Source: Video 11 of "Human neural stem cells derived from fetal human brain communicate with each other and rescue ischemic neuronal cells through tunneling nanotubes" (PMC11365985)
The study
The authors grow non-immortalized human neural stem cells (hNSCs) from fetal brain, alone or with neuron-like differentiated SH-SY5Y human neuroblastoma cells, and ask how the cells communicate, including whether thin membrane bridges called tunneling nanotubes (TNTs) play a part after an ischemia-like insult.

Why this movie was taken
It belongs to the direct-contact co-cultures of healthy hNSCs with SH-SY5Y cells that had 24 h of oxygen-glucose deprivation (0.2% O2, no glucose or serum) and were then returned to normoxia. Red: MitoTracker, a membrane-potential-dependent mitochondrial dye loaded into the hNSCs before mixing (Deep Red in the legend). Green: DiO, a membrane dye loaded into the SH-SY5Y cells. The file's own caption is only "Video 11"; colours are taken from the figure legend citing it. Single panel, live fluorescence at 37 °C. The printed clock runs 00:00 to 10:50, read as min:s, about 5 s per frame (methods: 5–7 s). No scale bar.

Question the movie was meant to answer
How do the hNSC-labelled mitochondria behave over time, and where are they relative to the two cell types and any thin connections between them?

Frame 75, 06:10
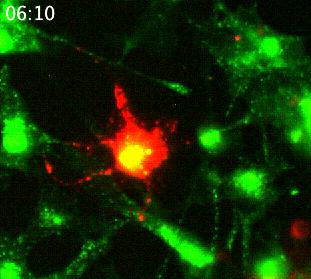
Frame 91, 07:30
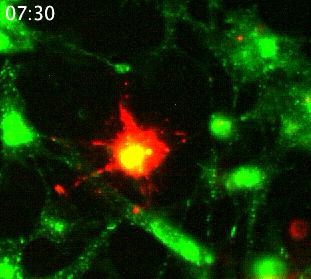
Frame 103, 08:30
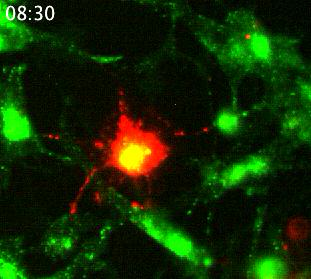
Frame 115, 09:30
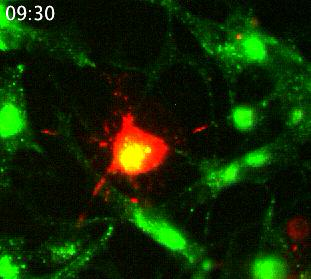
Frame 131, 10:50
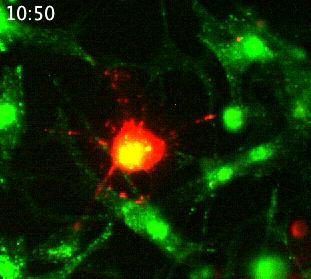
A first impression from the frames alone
A DiO-labelled protrusion appears to reach the round SH-SY5Y cell and becomes a lasting, thickening SH-SY5Y to SH-SY5Y connection. Seen: a thin DiO strand from the neighbouring cell comes near the round cell and its side process around 05:15-05:30, shortens or moves off by 06:30-06:45, then lies closer with its tip just short of the cell at 07:40-08:00. It meets the cell by about 08:20, stays for the rest of the film and is wider at 10:30. The notes concentrate on hNSC links and do not follow this. Inference: a homotypic contact may be forming live by protrusion, an alternative to bridges left as cells separate. It coincides with the MitoTracker body leaving the round cell toward the hNSC (07:50-08:20), which may be chance. The round cell then has a lasting contact on one side and an hNSC mitochondrial filament approaching on the other.

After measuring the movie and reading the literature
Drifting round cell meets a neighbour's shrinking process
In one event in one field, a thin process from a dye-labelled neuron-like cell that had pulled back from a rounded neighbour appears to touch it again, mostly because the round cell drifted towards it, but whether the two are physically joined cannot be told and the strand does not bend when the cell later jerks aside.

First, what cannot be shown: whether the strand touches the cell in z, adheres, fuses or passes cargo. And the one mechanical test available went against firm attachment. This is one event, in one cell pair, in one field; Videos 12 and 13 are the same field in phase contrast, not repeats.

The core observation holds. In DiO and phase, a tapered process from the upper DiO-positive cell ends short of the round cell for about three minutes and meets it in projection around frames 102-105. It is broader late in the film, clearly in phase, less consistently in DiO.

The biology differs from a protrusion seeking a target. At frames 48-60 the neighbour's foot already overlapped the round cell's stalk and a fibre beside it. From frame 64 to 94 the tip withdrew 24 px while the cell came 24-25 px nearer, leaving the gap unchanged. The gap then closed by 12-14 px, about half by tip extension. Overall the tip made a net retreat and the cell did the travelling.

The cell also had an older DiO-positive stalk on its right. The stalk's knob and the cell moved together before the stalk was lost at frames 115-118, and the cell then snapped about 12 px left with a still background. Late traction by the stalk is a fair inference. It does not explain earlier drift, which began before the stalk was clear.

The new contact is weaker than the first reader described. As the cell slid right, its distance from the strand end reopened to about 7 px at frame 117, and closed again after the snap. The strand itself stayed within 229-233 px in x throughout. A thin line to the left-hand fibre, strongest just before the snap, is a better candidate for what held the cell. Overlap in projection therefore remains a serious rival.

The MitoTracker body began leaving before contact, so contact did not trigger it here.

The passages and figures of the source paper that I read do not report this contact; Fig 7B stops at 03:25, and Fig 6 and Supplementary Figs 2-3 do not follow contacts in time. PMC5322400 already shows SH-SY5Y links arising by protrusion and by separation. What remains is a single case of contact turnover in which cell-body movement did most of the work, of low interest.

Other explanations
1. Projection overlap, strand above or below the cell (0.17, raised after the checks). For: no z-data; the vertical fibre crosses the same cell; no strand deflection and partial reopening. Against: the strand ends at the cell margin and mostly follows it to the end.

2. A new bridge formed by protrusion, as the first reader suggested (0.10). For: 6-8 px of late tip extension, and a real gap. Against: the tip had been retreating for 2.5 min, an earlier overlap existed, net closure was by the cell, and there is no sign of load or continuity.

3. Attached all along and only coming into focus (0.03). Against: the gap is present in both channels, and phase strand contrast was 20-28 from f73 to f105. For: DiO strand contrast did vary widely (21-88 over f82-103), sharpness drifted, and a faint link hidden in the halo is possible.

4. Contact triggers exit of the MitoTracker body: rejected for this one event. Red inside the cell peaks at f94 and falls by f97, when red to the left has already risen, before contact at f102-105.

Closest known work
PMC5322400 (opened), nearest: time-lapse of SH-SY5Y cells forming links by both dislodgement and protrusion, with contact and retraction. Same cell line and kind of event. Differs: alpha-synuclein or membrane reporters, no ischemia-like insult. It warns that only observed transfer separates TNTs from similar processes. Left as new: one case in which the cell body, not the tip, did most of the travelling; no new mechanism is shown.

PMC13237313 (opened): review of both formation routes. 
PMC5180355 (opened): sets out the same two routes. 
PMC6414652 (not opened, abstract opening only): adhesion failure and recoil in fibrous matrix; a lead only.

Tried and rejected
The claim of unbroken, load-bearing attachment in my first version was dropped after checks. The ridge kymograph was contaminated by cell body and stalk, so tip tracing was used. DiO tracing failed in single frames at f61-64; 3-frame medians were used. The phase tip jump at f96-98 (102 to 113) is probably a halo effect. Strand x at y=104 is unreliable near the cell (values 222-241) and was not used. Left-link contrast outside f111-119 rests on 2 pixels and was not used. A stage jump at the snap was rejected. Searches for handover and recoil and for links formed as cells part gave nothing closer.

